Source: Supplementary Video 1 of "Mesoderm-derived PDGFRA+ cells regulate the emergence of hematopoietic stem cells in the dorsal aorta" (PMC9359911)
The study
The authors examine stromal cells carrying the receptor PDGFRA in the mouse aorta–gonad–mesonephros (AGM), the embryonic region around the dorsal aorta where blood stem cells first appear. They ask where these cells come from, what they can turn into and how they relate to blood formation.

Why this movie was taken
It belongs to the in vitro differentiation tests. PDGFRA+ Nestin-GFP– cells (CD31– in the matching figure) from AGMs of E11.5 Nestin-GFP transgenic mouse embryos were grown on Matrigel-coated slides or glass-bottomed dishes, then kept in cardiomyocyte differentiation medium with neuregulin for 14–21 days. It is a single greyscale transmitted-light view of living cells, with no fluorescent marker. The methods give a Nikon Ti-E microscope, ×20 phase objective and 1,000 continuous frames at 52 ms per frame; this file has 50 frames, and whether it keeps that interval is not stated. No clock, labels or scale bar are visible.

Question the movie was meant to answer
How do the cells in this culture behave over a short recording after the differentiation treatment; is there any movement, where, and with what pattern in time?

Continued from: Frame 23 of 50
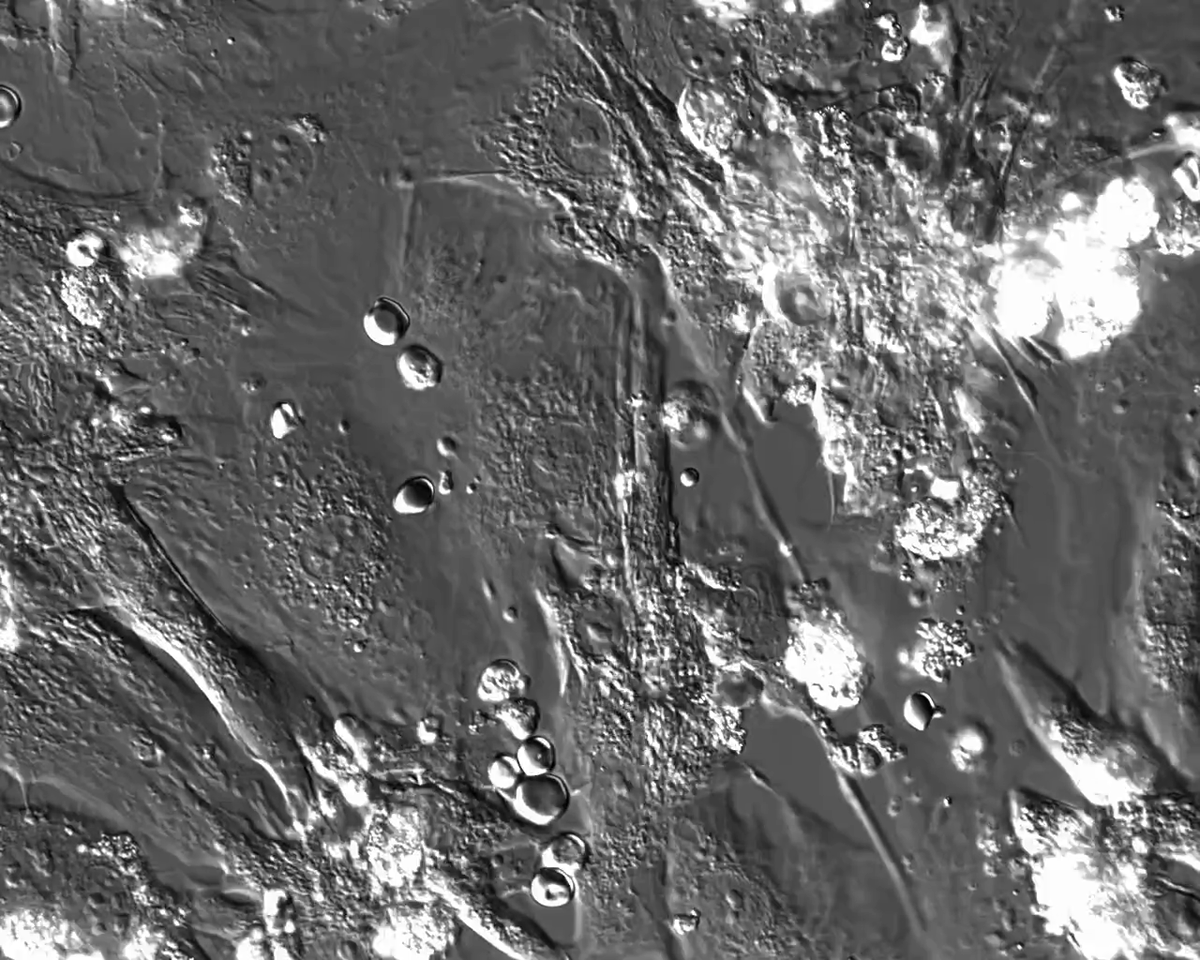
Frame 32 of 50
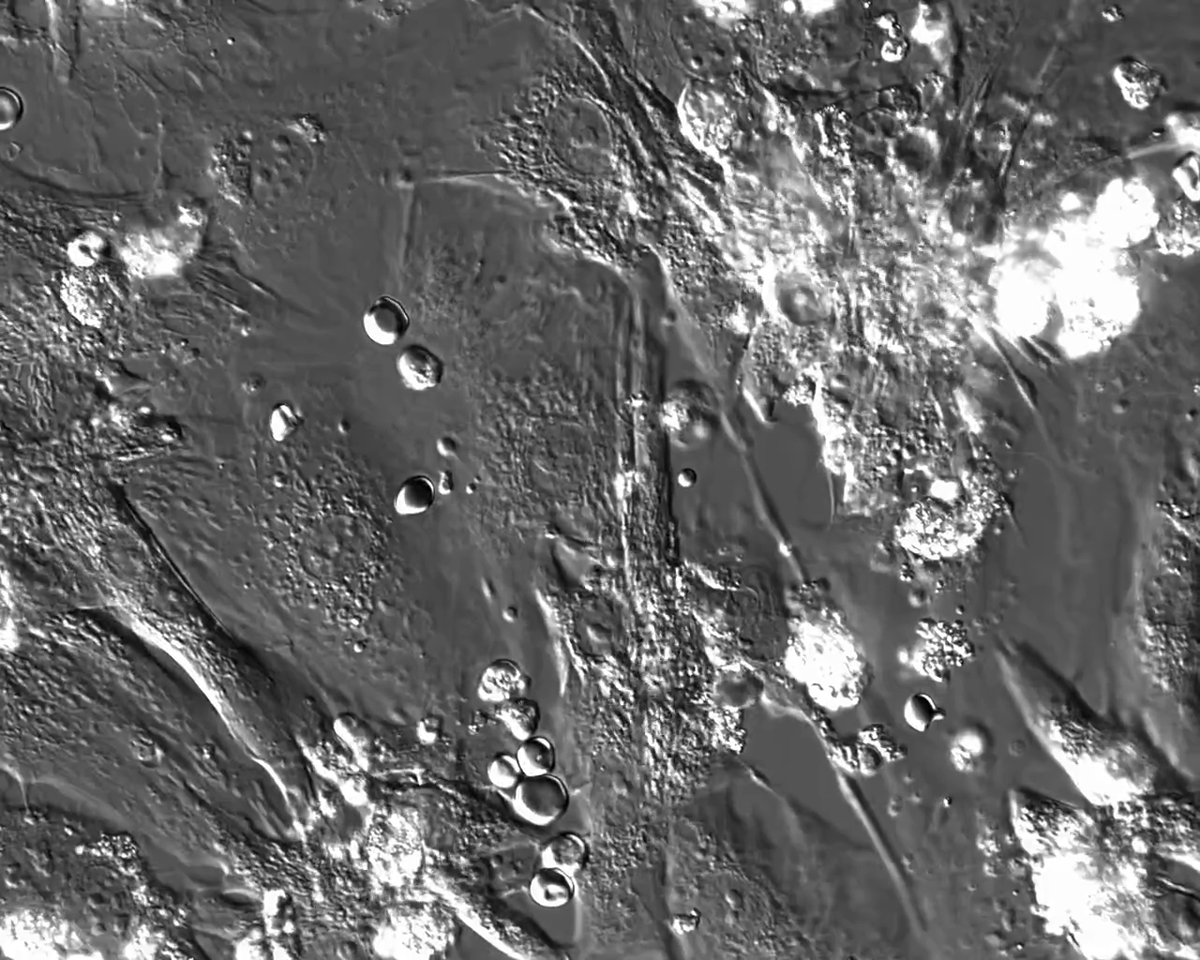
The contractile patch has completed two more twitches of the same form, starting near frames 25 and 29, and its resting state is essentially unchanged. The cells shortened abruptly within about one interval, stayed shortened for roughly one more, then lengthened over the next two. The upper rounded body moved inward and back, the refractile clump followed it from the side, and the prominent nucleus and lower border made their smaller excursions and returned, so the anchorage has not visibly slipped.

The beats still fall about four and a half intervals apart, with nearly equal excursions. If the file keeps the 52 ms interval, that would be about 4.3 beats per second. This is fast beside cultured E10.5 mouse heart cells, which beat about once per second in one study (PMC9866089), so the rate needs a confirmed interval. Such regularity probably reflects a pacemaker-like membrane or calcium clock, with calcium cleared before each new release. The cord and the granular cells at the opposite edge shorten in the same beats, which favours an electrically connected, cardiomyocyte-like population without proving it. The broad spread cells between them still show no beat of their own and are probably non-contractile stroma.

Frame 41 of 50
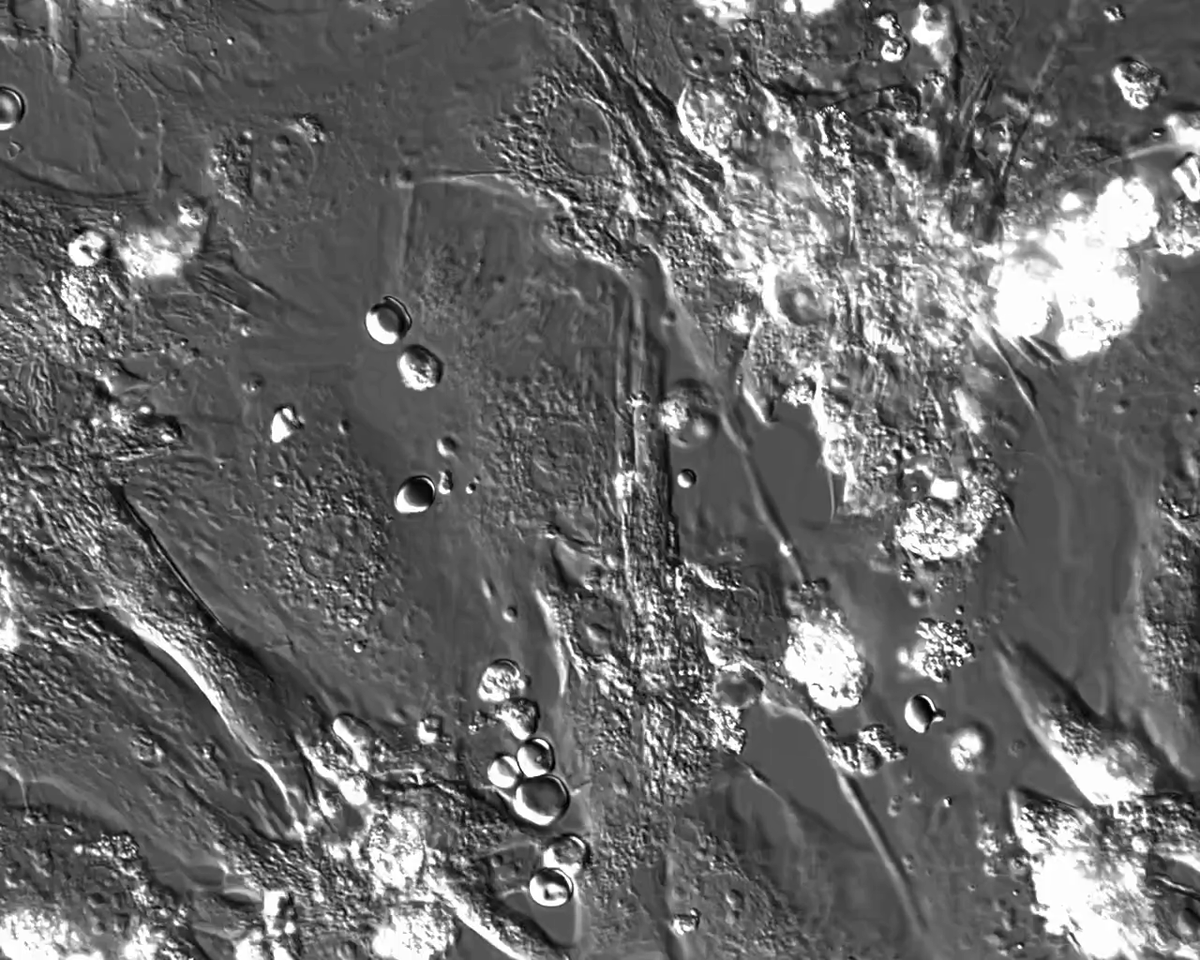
The contractile patch has gone through two more twitches, starting near frames 34 and 38, and returned to almost the same shape as in frame 32, so the beat has been steady in form across the movie. Its upper rounded body and the strands beside it move abruptly toward the patch centre within about one interval, and the attached clump is drawn in with them. The cells hold briefly, then lengthen over about two intervals. The prominent nucleus and the lower border make the same smaller movements as before.

This unchanged pull and recovery shows no visible fatigue, tightening or loss of anchorage. Each calcium release is probably followed by comparable reuptake before the next one, with elastic neighbours restoring length. Nine onsets from frame 2 to frame 38 fit eight cycles of four and a half intervals, and the excursions show no alternation between strong and weak beats. The cord and the granular cells at the opposite edge are still in step with the patch, so their link, whatever carries it, has not failed on any beat so far. Contractility is therefore spread over several groups, with a cardiomyocyte-like identity likely but unproven.

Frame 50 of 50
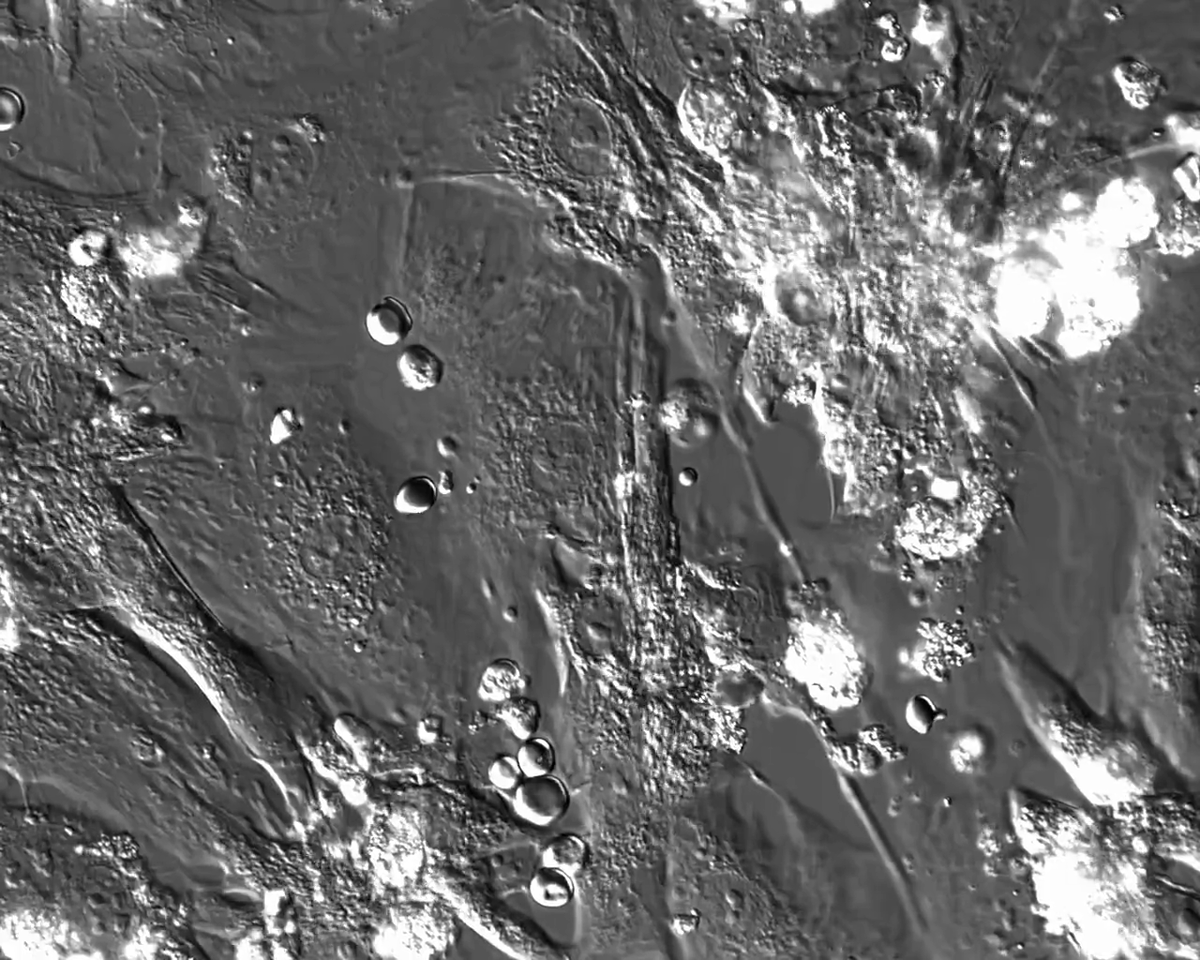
The contractile patch has beaten twice more, starting near frames 43 and 47, and is near full relaxation as the recording ends, so its contraction machinery resets reliably. In each beat the upper rounded body and the attached clump are pulled inward within about one interval, the prominent nucleus follows about half as far as the rounded body, and all return over the next two to three. The last excursions are close in size to the first.

Eleven onsets from frame 2 to frame 47 fit ten cycles of four and a half intervals. At 52 ms per interval this would be about 4.3 beats per second; if frames were left out of the file, the true rate would differ and could be aliased.

Overall, AGM PDGFRA+ stromal descendants include at least three separate groups, the crowded patch, the dense cord and the granular cells at the opposite edge, that twitch repeatedly and together without visible stimulation, probably through spontaneous calcium cycling shared by electrical coupling. This supports cardiomyocyte-like function; sarcomere staining and calcium imaging would be needed to establish identity and mechanism. The broad spread cells between the groups show no beat of their own.

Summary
Several groups of AGM-derived cells twitch repeatedly, together, and reset after each beat. The strongest is the crowded patch: it shortens within about one interval, holds for roughly another, lengthens over about two, then stays near rest for about one. The upper rounded body moves furthest of its landmarks; the prominent nucleus follows about half as far, the clump about a third and the lower border about a quarter. A dense cord shortens along its own length, and granular cells at the opposite edge of the field pull away from the patch, in the same beats. Probably, spontaneous calcium release drives myosin pull, then calcium removal and elastic recoil restore length.

Onsets fall near frames 2, 7, 11, 16, 20, 25, 29, 34, 38, 43 and 47: eleven beats, about 4.5 intervals apart. At 52 ms per interval this would be about 4.3 beats per second, but the file's interval is unknown, and if frames were skipped the apparent rhythm could be aliased. Frames 5, 14, 23, 32, 41 and 50 look alike because each falls three intervals after an onset. Beat size and resting shape show no visible fatigue.

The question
The movie clearly shows movement: regular, reversible twitches in at least three cell groups, separated by broad spread cells that barely move. Frame 3 shows the shortened state and frames 5, 14 and 32 late relaxation. It answers the rate only partly, because the frame interval is uncertain.

Spontaneous, regular, synchronous twitching supports cardiomyocyte-like function in some descendants of PDGFRA+ cells. There is a precedent: cells from the adult adipose stromal fraction can form beating clusters with synchronised contractions (PMC7810870). The movie does not establish identity, since skeletal or smooth muscle-like cells can also contract, and without an untreated culture it cannot show that the medium caused the beating.

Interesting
1. Three groups beat in step, within a fraction of an interval, on all eleven beats. The cord's two ends approach each other and the edge cells move away from the patch, so neither is simply towed by it. Electrical coupling through connecting cells is the likeliest reason; fibroblasts can relay beats between cardiomyocytes (PMC3123623). Cell masses at the lower margin also move with the beat, more weakly and perhaps passively. Confidence is high for the shared rhythm, moderate for active shortening of the edge cells, low for the route. Image calcium across the field, block gap junctions, or cut the spread cells between groups.

2. The rhythm is very regular. The five-four alternation in frame gaps comes from sampling a 4.5-frame cycle: beats laid over one another follow a single curve, with no strong-weak alternation. The patch is shortened by more than half its excursion for nearly half the cycle, leaving only about one interval near rest. This could reflect fast pacing or slow, immature calcium reuptake. At 52 ms the rate would be about four times that of cultured E10.5 mouse heart cells (59 beats per minute; PMC9866089), so the true interval matters. Use timed, faster imaging with calcium dye, and SERCA or pacemaker-current inhibitors.

3. Displacement within the patch is uneven. Cells between the clump and the prominent nucleus move most, the nucleus is carried the same way, and the lower border moves little. This probably reflects where contractile cells lie and where adhesions or neighbours are stiff. The movement is certain, the explanation a guess. Combine traction-force microscopy with α-actinin, cardiac troponin and vinculin staining.

